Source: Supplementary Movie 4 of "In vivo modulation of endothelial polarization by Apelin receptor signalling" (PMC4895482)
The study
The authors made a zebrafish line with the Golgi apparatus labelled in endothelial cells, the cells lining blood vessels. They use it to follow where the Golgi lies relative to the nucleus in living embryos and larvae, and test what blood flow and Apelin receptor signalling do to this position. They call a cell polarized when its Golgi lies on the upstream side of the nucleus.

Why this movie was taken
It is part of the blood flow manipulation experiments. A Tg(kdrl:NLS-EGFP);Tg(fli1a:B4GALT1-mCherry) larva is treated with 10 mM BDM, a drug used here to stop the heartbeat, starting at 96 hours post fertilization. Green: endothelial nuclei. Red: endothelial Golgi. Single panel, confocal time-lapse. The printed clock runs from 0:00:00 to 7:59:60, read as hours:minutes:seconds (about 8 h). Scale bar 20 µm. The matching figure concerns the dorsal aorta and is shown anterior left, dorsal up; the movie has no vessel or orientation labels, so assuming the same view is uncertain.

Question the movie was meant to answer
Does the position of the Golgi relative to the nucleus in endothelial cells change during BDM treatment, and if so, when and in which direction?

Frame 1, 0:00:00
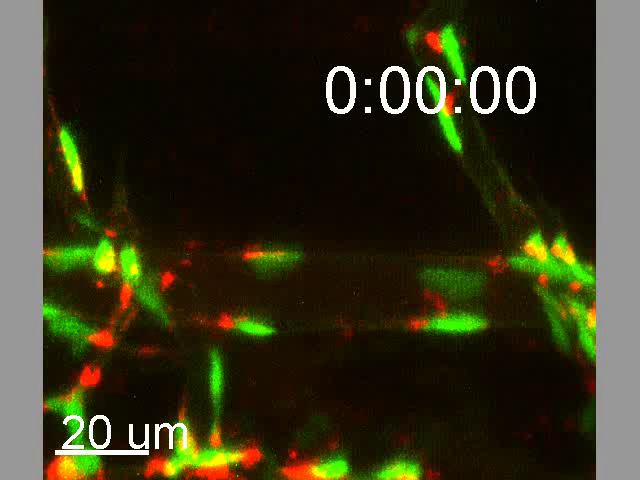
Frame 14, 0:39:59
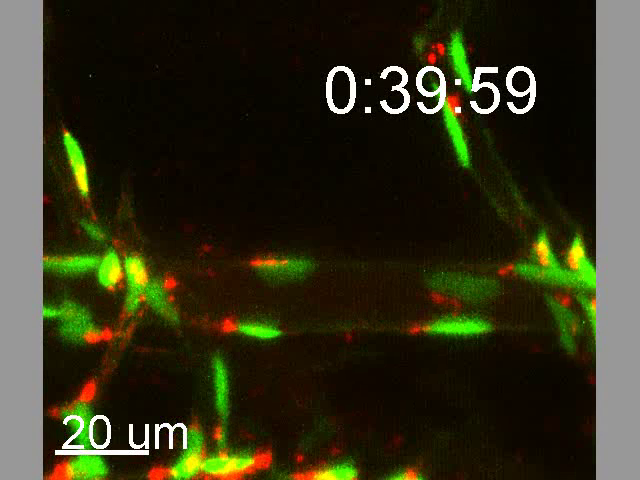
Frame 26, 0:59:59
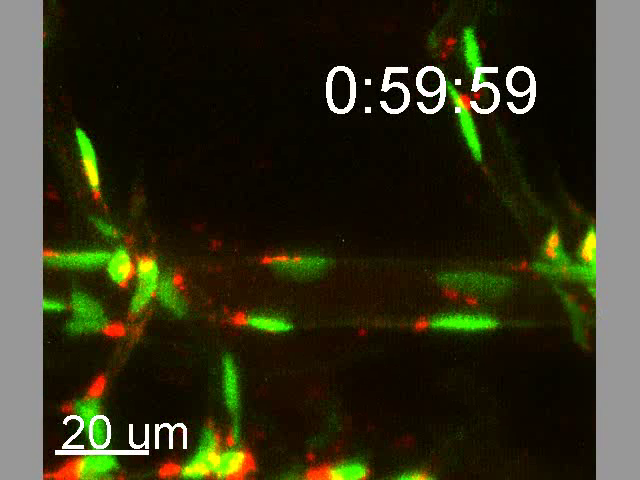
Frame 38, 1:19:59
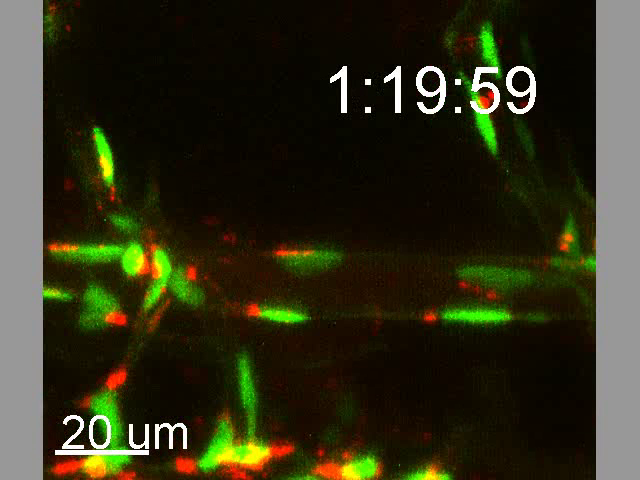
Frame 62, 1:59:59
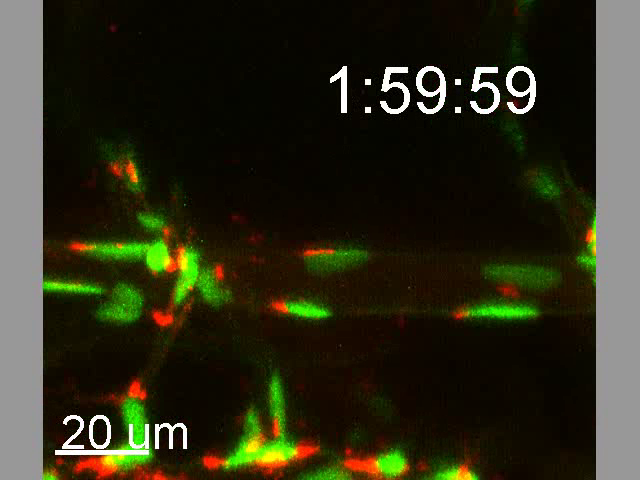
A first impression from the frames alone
Aortic nuclei converge on the branch point from both sides. Frames: relative to the rounded cell at the junction, the upper-wall, left lower-wall and right lower-wall nuclei end roughly 4, 6 and 10 µm closer (rough contact-sheet estimates), while the lateral spacing of the slender cell to the junction is almost unchanged. On the opposite side of the junction, a spindle nucleus on the lower side of the aorta also moves a few microns toward the junction, and the long upper-wall nucleus moves toward it for part of the time. Inference: relaxation of nuclei that flow had dragged downstream predicts the same direction everywhere, but here the shift is upstream on one side and downstream on the other. Axial shortening of the slackening aorta around an anchored branch point, or attraction toward the junction, fits better. The displacement also seems larger farther away, as a length strain would give. Golgi moving less than nuclei shows that strain is not the whole explanation.

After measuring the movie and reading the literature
No shared pull toward the branch point
In a fish larva treated with a drug meant to stop the heartbeat, six cell nuclei in the main artery shifted along the vessel at different times, amounts and directions, which does not look like the artery shortening toward its side branch.

First, what could not be tested: flow, cell borders and depth are not visible, and no other movie has BDM or this stage. Everything here is one larva and six nuclei in 2D projection.

The proposal was that, after BDM, aortic nuclei on both sides of a branch are drawn toward it, as if the slack aorta shortened. The movie holds 25 separate pictures. I measured nuclei relative to the branch's crescent nucleus and repeated the main right-side results against a dorsal intersegmental nucleus, with the same directions.

Some motion is real. During the main move, 2 of 4 right-side nuclei approach the branch, by about 5 and 11 µm. One does not move and one goes 4 µm the other way. Neither left-side nucleus clearly approaches then. At the end, 3 of 4 nuclei still measurable are about 3 µm nearer, including the left spindle. This is the best support for the reader, but a control cell drifts away by the same amount and the spindle also shortens.

Tests of axial shortening mostly go against it. Two nuclei starting at the same distance separate by 16 µm. Displacement shows no relation to distance, although four nuclei give little power. The next branch keeps its spacing for the 1 h 40 min it can be measured. Later, intersegmental landmarks above the aorta do not come closer, but they lie off the vessel, so late shortening of the aorta alone is unlikely rather than excluded.

What remains is individual behaviour. In 2 of 4 right-side cells the nucleus slides upstream past a Golgi that hardly moves during the same interval. In one of these, the Golgi had earlier moved more than the nucleus. In a third cell the Golgi moves farther than the nucleus, as the authors describe; in the fourth the offset fluctuates. The visible aorta narrows. Relaxation of flow-imposed position could explain the two lower-wall cells, but not the others; wall slip, migration or projection may contribute.

The paper describes Golgi movement. Fig. 3i shows two of these cells and the diameter fall without a branch reference; Supplementary Fig. 4a-c shows intersegmental cells. The nearest opened paper shows flow displacing nuclei relative to the Golgi in culture, with polarity persisting at least an hour after flow stops.

Conclusion: real shifts of single nuclei, no demonstrated two-sided convergence. The leftover, 2 of 4 nuclei sliding past their Golgi, is a weak lead of a known kind.

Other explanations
1. Axial shortening around an anchored branch (about 7%). Needs: (a) displacement growing with distance: not seen, r = -0.07 over 4 nuclei, low power; (b) nuclei at one distance moving alike: failed, R and F start at 326 and 324 px and separate by about 72 px (16 µm); (c) fixed landmarks coming closer: J to next-branch nucleus is 408-411 px at k0-5, then out of frame; afterwards, above the aorta, an intersegmental Golgi goes 327 to 345 px and a dim intersegmental nucleus 359 to 360 px (k5-15; 358-379 in between). Those lie off the aorta and change height, so late shortening of the aorta alone is not strictly excluded. For: R, the farther lower-wall nucleus, moves more than L; end-state signs of U, L and spindle.
2. Attraction to the junction (about 3%). For: late spindle. Against: F leaves, L returns, long upper-wall nucleus shows no net change.
3. Upstream relaxation after drag loss as the sole cause (about 10%). For: L, R. Against: F, U, late spindle.
4. Tilt, drift or projection as main cause (about 5%; as contributor about 15%). Field drifts about 150 px. Against as main: D and the intersegmental landmarks do not converge.
5. Active migration of single endothelial cells: untested, no junction marker; compatible with the committed reading.

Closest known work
PMC3798183 (opened by keyword passages), nearest: flow drag or a passing bubble displaces HUVEC nuclei downstream relative to Golgi/MTOC (8 µm on average with the bubble). Same: polarity altered by nuclear displacement. Different: flow on rather than off, in culture; polarity persisted at least 1 h after flow stopped. What is left as new is only a descriptive lead: 2 of 4 nuclei sliding upstream past the Golgi over hours in one BDM-treated larva.
PMC4895482 (opened): source; same cells U and L, described as Golgi movement.
PMC8318303 (abstract opening only): nucleus migration in zebrafish caudal vein pruning; different vessel and process.
PMC11632009 (abstract opening only): lower flow narrows zebrafish arteries; diameter only.
No search result I saw describes convergence on a branch after flow loss; the search was limited to openly available papers.

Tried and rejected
289 frames as independent (25 distinct images). Automatic tracking of the upper right intersegmental nucleus (clock text), replaced by its Golgi and a dim nucleus. P before k9 (caught J). R after k17 (merged blob). Spindle before about k8 (frame edge). Haze width after k20 (failed). Near tip of long upper-wall nucleus (window limit). A check Golgi readings for L at k15-17 jumped to another cell's spot; a check with one connected spot removes the jump with raw or lightly subtracted red, but not with heavy green subtraction at k16. F's Golgi was not measured in the first report; measured in a check, it goes against a general nucleus-slides reading.

